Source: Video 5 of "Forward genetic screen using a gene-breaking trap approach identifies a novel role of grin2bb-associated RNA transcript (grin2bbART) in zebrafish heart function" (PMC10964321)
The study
The authors made zebrafish lines with a gene-breaking transposon inserted at random and studied one line, bh, with an insertion in intron 2 of grin2bb. They compare hearts of wild-type, heterozygous and homozygous fish, and of embryos injected with antisense morpholinos against an RNA transcribed at the insertion site.

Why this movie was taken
It appears to be part of the live description of the embryonic heart, probably at 2-3 days post fertilization. The orange-red signal is probably RFP driven by the heart-specific myl7 promoter, which outlines the chambers. It is a single panel. Printed labels: A (atrium), V (ventricle), and IN and OUT (probably the inflow and outflow sides). Whether the embryo is wild type, bh mutant or morpholino-injected is not known. No clock or scale bar is visible; frame interval and playback speed are not stated, and many frames are duplicates.

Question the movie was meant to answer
What do the two labelled chambers look like, and how do they move over time?

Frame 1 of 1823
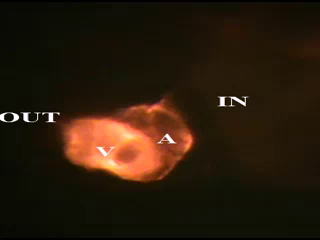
The embryonic zebrafish heart is a two-chambered pump. Blood enters the atrium from the inflow side, crosses the atrioventricular canal into the ventricle and leaves through the outflow tract. In zebrafish generally, pacemaker cells near the inflow start each beat. The action potential spreads through the atrial muscle, slows at the canal and then excites the ventricle, and calcium release makes the cardiomyocytes shorten, so the chambers contract in turn. The reporter is probably myl7-driven RFP, which would mark the muscle and leave blood and endocardium dark. The movie can test whether this alternation holds here, though the embryo's genotype is unknown.

At this moment the atrium looks filled: its thin muscle forms a wide, rounded outline around a dim interior. The ventricle is compact and much brighter, with a thick wall around one small dark hollow, which suggests it is at or near contraction. The hollow is probably residual lumen, but could be the canal seen end-on. The brightness difference fits thicker, denser ventricular muscle, although focus could add to it. The chambers overlap, with part of the atrium beside and probably behind the ventricle, as expected once the heart tube has looped. One frame cannot establish the phase, rhythm or direction of flow.

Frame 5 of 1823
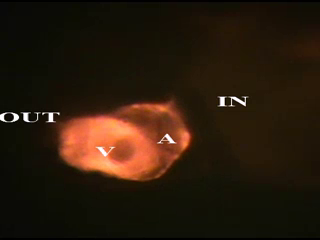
The ventricle is beginning to relax, while the atrium remains full. The dark hollow widens by about a third and the brightest muscle around it dims, as expected if the wall thins and spreads. In heart muscle generally, this follows calcium being pumped back into stores, which lets the cross-bridges release. The ventricle has lengthened only slightly, by about 2%, because its atrial end shifts toward the outflow along with its outflow end. Most of that outward movement is therefore the whole heart shifting, and relaxation is read mainly from the wall and the hollow, which supports the earlier reading that the ventricle began near peak contraction.

The atrium shows no clear contraction yet. Its lumen is almost unchanged, and the notch in its wall near the inflow smooths out while the chamber stays large. That fits a wall stretched by continuing venous return better than muscle starting to shorten, although a very early contraction cannot be excluded. The hollow moves and widens with the ventricle, which fits a lumen, though a moving canal opening is still possible. Blood itself is unlabelled, so flow is inferred.

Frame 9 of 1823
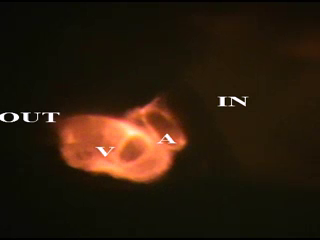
The atrium has contracted and the ventricle has filled, the first clear transfer between the chambers, with this moment lying near the end of atrial emptying. The atrial muscle has drawn in on most sides, shrinking the wide, rounded chamber to a narrow pocket around a small dark lumen less than half its former area. The wall that extended below the ventricle has withdrawn, while the inflow corner stays drawn out to a point, probably because it is tethered to the inflow tract.

The ventricle swells into the space the atrium gives up, lengthening by about an eighth, and its outflow end dims, as expected if the wall stretches over a growing lumen. Whole-heart movement cannot explain this, because one chamber shrinks while the other grows. The simplest reading is that atrial pressure drives blood through the canal into relaxed ventricular muscle.

The hollow does not widen further as the ventricle fills. It shifts toward the inflow with the ventricle's atrial end, becomes more oval and gains a sharp, bright rim separate from the dim outflow region. A hollow that moves with the atrial end but does not swell with the chamber is more likely than I first thought to be the atrioventricular opening ringed by muscle, though a focus shift could also sharpen a lumen's edge.

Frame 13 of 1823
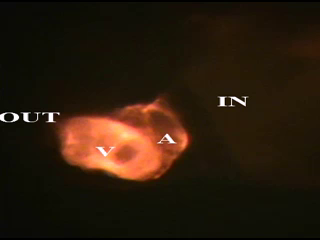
The heart has passed from atrial to ventricular contraction: the ventricle is already well into its squeeze while the atrium relaxes and refills. The ventricle's atrial end draws back toward the outflow, whose outer edge barely moves, so the chamber shortens by nearly a tenth. Its dim outflow region brightens, as expected if shortening muscle thickens around a shrinking lumen. The atrial contraction has thus been followed by a ventricular one, the order expected if excitation is delayed at the canal, a delay present in zebrafish from about 36 hours [PMC8558220], although electrical activity is not seen here.

The atrium's thin muscle spreads out again beside the ventricle and along its lower edge, reopening a wide, dim lumen, while the inflow corner remains pointed. Venous return probably fills it, and the retracting ventricle may help by pulling the shared boundary. Some backflow through the canal cannot be excluded, because blood is unlabelled.

The hollow shrinks only slightly and its rim blurs, and it travels toward the outflow with the ventricle's atrial end. That fits an opening at the canal, but a residual lumen near that end would move likewise, so its identity remains open.

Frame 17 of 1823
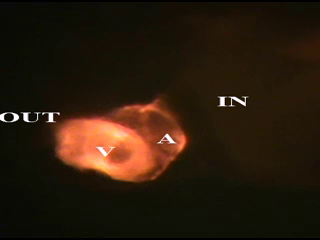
The ventricle continues to contract while the atrium refills, and the two movements now look mechanically linked. The ventricle's atrial end retreats again while the atrium's outer wall and pointed inflow corner hardly move, so the atrial lumen widens mainly at the shared boundary, including along the lower edge. This strengthens the idea that the shortening ventricle helps draw the atrium open, probably as venous blood enters, although passive relaxation of the atrial muscle could contribute.

The ventricle's outflow end moves slightly outward rather than staying still, so the chamber shortens only modestly and part of the change is a shift of the whole ventricle. Blood pushed toward the outflow could also distend that end, but ejection is not visible. The dim patches there become more even, consistent with thickening muscle.

The hollow travels with the ventricle's atrial end again and keeps its size and contrast. It therefore behaves as part of the canal end of the heart rather than as the cavity being squeezed, but a muscular outline alone cannot show whether a valve has closed.

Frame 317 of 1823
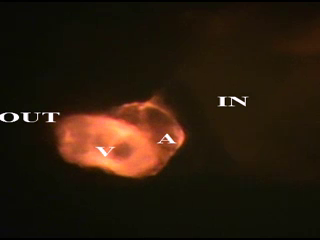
The heart is still beating about 19 cycles later with the same alternation: the atrium empties as the ventricle fills, then the ventricle shortens as the atrium reopens. Here it is partway through ventricular contraction, with the outflow region still somewhat dim and the atrium refilling. Neither chamber shows lasting enlargement or collapse, and the thick ventricular and thin atrial muscle look unchanged. Beats recur about every 15 frames without a missed ventricular contraction, so excitation probably still reaches the two chambers in sequence, with no obvious block, although the rate per minute and subtle irregularity cannot be judged. The whole heart sits a little further toward the outflow, a displacement that leaves its beat unchanged.

The bright ridge beside the inflow corner recurs in the refilling atrium and flattens when the chamber is fullest, so it is probably a fold of atrial wall, slack until blood stretches it.

The ventricular hollow persists through both phases. This does not mean that the canal stays open, because unlabelled endocardial cushions could close it within a dark muscular ring; a residual lumen also remains possible.

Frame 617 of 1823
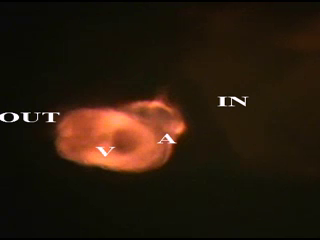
The heart keeps its two-chamber alternation after about 19 more beats, here with the atrium contracting and the ventricle filling. The atrium's dim lumen has largely closed near the inflow, but a thin strip of wall still runs along the ventricle's edge and the ventricle is not yet at its longest, so the atrial stroke is under way rather than finished. Its outer corner is compact and bright, as expected where shortening muscle bunches up, although a fold seen edge-on would look similar. The ventricle's outflow region is dimming as its wall stretches.

Both chambers reach about the same extremes as in earlier beats, so the movie shows no sign of progressive dilation or failing contraction. The hollow is widest now, while the ventricle is relaxed and receiving blood, and has been narrower once the atrium has finished emptying. It therefore opens before the ventricle is fullest, which fits a canal opening for inflow better than a cavity swelling with the chamber, though overlap and focus also change its edge.

The full atrium just before this moment gives way to a contracted one within four frames, about a quarter of a beat. Any one beat is sampled sparsely, but successive beats are caught at slightly different points. Put together, they repeat one order, atrial contraction first and ventricular shortening after it, which strengthens the inferred direction of excitation.

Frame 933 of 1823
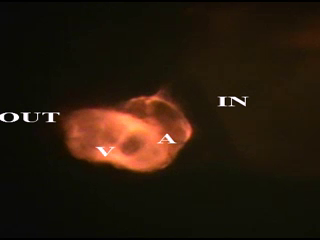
The heart keeps the same alternation, and at this moment the ventricle has begun contracting while the atrium refills. The ventricle's outflow end has drawn inward and its dim interior is more even, while the atrial muscle has spread into a wide pouch with its fold showing. The fold disappears when the atrium is fullest, which supports slack wall being stretched flat by blood.

The atrium empties abruptly, within about a fifth of the beat, but refills over more than half of it. This fits a nearly synchronous muscle twitch followed by slower venous filling, aided by the shortening ventricle, though the timing has to be pieced together from several beats.

The hollow stays sharply rimmed in early ventricular contraction, and a bright muscle band separates it from the outflow-side lumen. This favours a muscular ring at the canal, without proving it.

Successive cycles match closely in size and timing, about 20 beats since the last view at a nearly constant period. They are not copies of one clip, because the images differ from beat to beat and the heart's position slowly changes. The stability over many beats therefore looks like a real, regular rhythm.

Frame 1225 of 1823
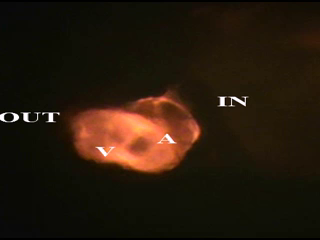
The heart keeps its alternating beat with no lasting change in either chamber: here the ventricle is contracting while the atrium refills. The ventricle has thick, bright muscle and is slightly shorter than in the previous view, as expected a little further into its contraction, and the atrium is again a wide, thin-walled pouch with its fold showing. Both chambers and the inflow point have shifted together toward the inflow by about 8% of the ventricle's length. That is displacement rather than shortening. It built up over many beats, so it is not rocking within one beat, and probably reflects drift of the embryo.

Atrial refilling again takes most of the ventricular contraction. From its smallest pocket the lumen nearly doubles within a quarter of a beat as the ventricle shortens, then goes on distending until the fold disappears as the ventricle starts to relax. The quickest gain coincides with ventricular shortening, which fits release of atrial muscle plus pull from the ventricle; the later gain probably reflects continuing venous return.

The ventricular hollow is slightly narrower and softer, but still moves with the ventricle's atrial end, so the canal remains its likelier identity.

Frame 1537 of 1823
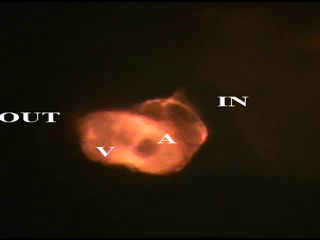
The heart is still running the same alternating pump cycle, with the ventricle contracting and the atrium, a wide thin-walled pouch with its fold showing, refilling. Neither chamber's size nor its muscle has changed lastingly after about 20 more beats, so there is still no sign of dilation or failing contraction.

The ventricle's outflow-side lumen is now easier to follow: it is a broad dim area when the atrium is emptied, then shrinks to a small patch as the muscle squeezes, while the rimmed hollow narrows far less. Two spaces behaving differently favour the hollow being the canal ringed by muscle, with the dim area the working lumen, although overlapping walls could mimic this.

Both chambers and the inflow point sit further toward the inflow side than at the matching phase before. The dim body tissue beyond the inflow has moved the same way, so the embryo as a whole is drifting rather than the heart changing its place in the body.

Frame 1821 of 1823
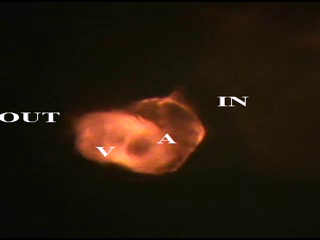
The heart ends the movie still alternating, now late in ventricular contraction with the atrium almost full. The ventricle's atrial end has drawn back toward the outflow, and the atrium's lumen has opened along the shared boundary and lower edge while its outer wall has moved little. This again fits contracting ventricular muscle helping to pull the atrium open as venous blood probably enters. The outflow end has also moved outward, so part of the change is whole-ventricle displacement.

The small dim patch in the ventricle fades further while the rimmed hollow stays distinct, which continues to favour working lumen and canal respectively, without proof.

The drift toward the inflow slows over this stretch and reverses a little at the end, without changing the beat. The ventricle's stroke, about 15% of its length, is the same as at the start after about 118 beats. Only about four images sample each beat, but they fall at different points in different beats, so the quick atrial emptying and longer refilling hold across beats. The movie shows sustained two-chamber pumping, but not flow, rate per minute or genotype.

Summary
The heart works as a two-chambered pump. Thin atrial muscle contracts and probably drives blood through the canal into the relaxed ventricle, then the thicker ventricular muscle contracts while the atrium reopens. One cycle shows this: the ventricle is compact at frame 1 and starting to relax at frame 5 with the atrium still full, the atrium is emptied and the ventricle filled at frame 9, and the ventricle shortens as the atrium refills at frames 13-17. The same phases recur at frames 317, 617, 933, 1225, 1537 and 1821, without lasting dilation or failing contraction. The ventricle shortens by about 15% of its length in early and late beats alike.

The beat repeats every 15.4 frames on average, about 118 beats, with little change in period. Successive beats are caught at different points, so together they resolve the cycle: the atrium empties within about a fifth of a beat, the ventricle shortens after that, and the atrium refills over more than half the beat. The whole heart also moves slowly, first slightly toward the outflow (to about frame 400), then toward the inflow, with a small return at the end. The nearby body tissue shifts the same way later on, so this is embryo drift, and the movie is not one looped beat. Late dimming along the kymograph line reflects this displacement, not weaker contraction.

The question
The movie answers this largely. It shows appearance clearly: the ventricle is compact and thick-walled with a persistent dark hollow, and the atrium is a thin-walled, folded pouch drawn to a point at the inflow, overlapping the ventricle (frames 1, 13, 1821). It also shows that the chambers move in alternation (frames 1-17), repeatedly and regularly (frames 317-1821).

It does not show valve action, blood flow, conduction delay or absolute heart rate. Blood is unlabelled and playback speed is unstated. A companion recording in the same layout (Video6), also without a genotype, shows a much larger, dimmer atrium and a beat about three times longer in frames, so by comparison this heart is neither dilated nor slow if both play at the same speed. Without a genotype label, it still cannot be called normal or affected by bh.

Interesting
1. The rimmed hollow persists through the beat, follows the ventricle's atrial end, and narrows less than the dim area toward the outflow. A similar ringed hollow persists in the study's heart labelled normal at 48 hours (Video3). It is probably the atrioventricular canal ringed by muscle, with the dim area the working lumen (moderate confidence). An endocardial reporter crossed into this line and imaged by light-sheet microscopy would test this.

2. The atrium reopens mainly along the boundary that the shortening ventricle pulls back, and it gains fastest during that shortening, so ventricular contraction may help fill it (high confidence in the coupled movement, low in suction). High-speed imaging of labelled blood cells, with optogenetic silencing of the ventricle alone, would test whether atrial filling slows.

3. A bright fold beside the inflow corner returns as the atrium refills and flattens when it is fullest. It may be slack wall stretched by blood, or a thicker muscle band seen edge-on (moderate confidence in recurrence, low in cause). Membrane-labelled atrial muscle imaged in 3D through the beat, with blood volume altered, would separate these.

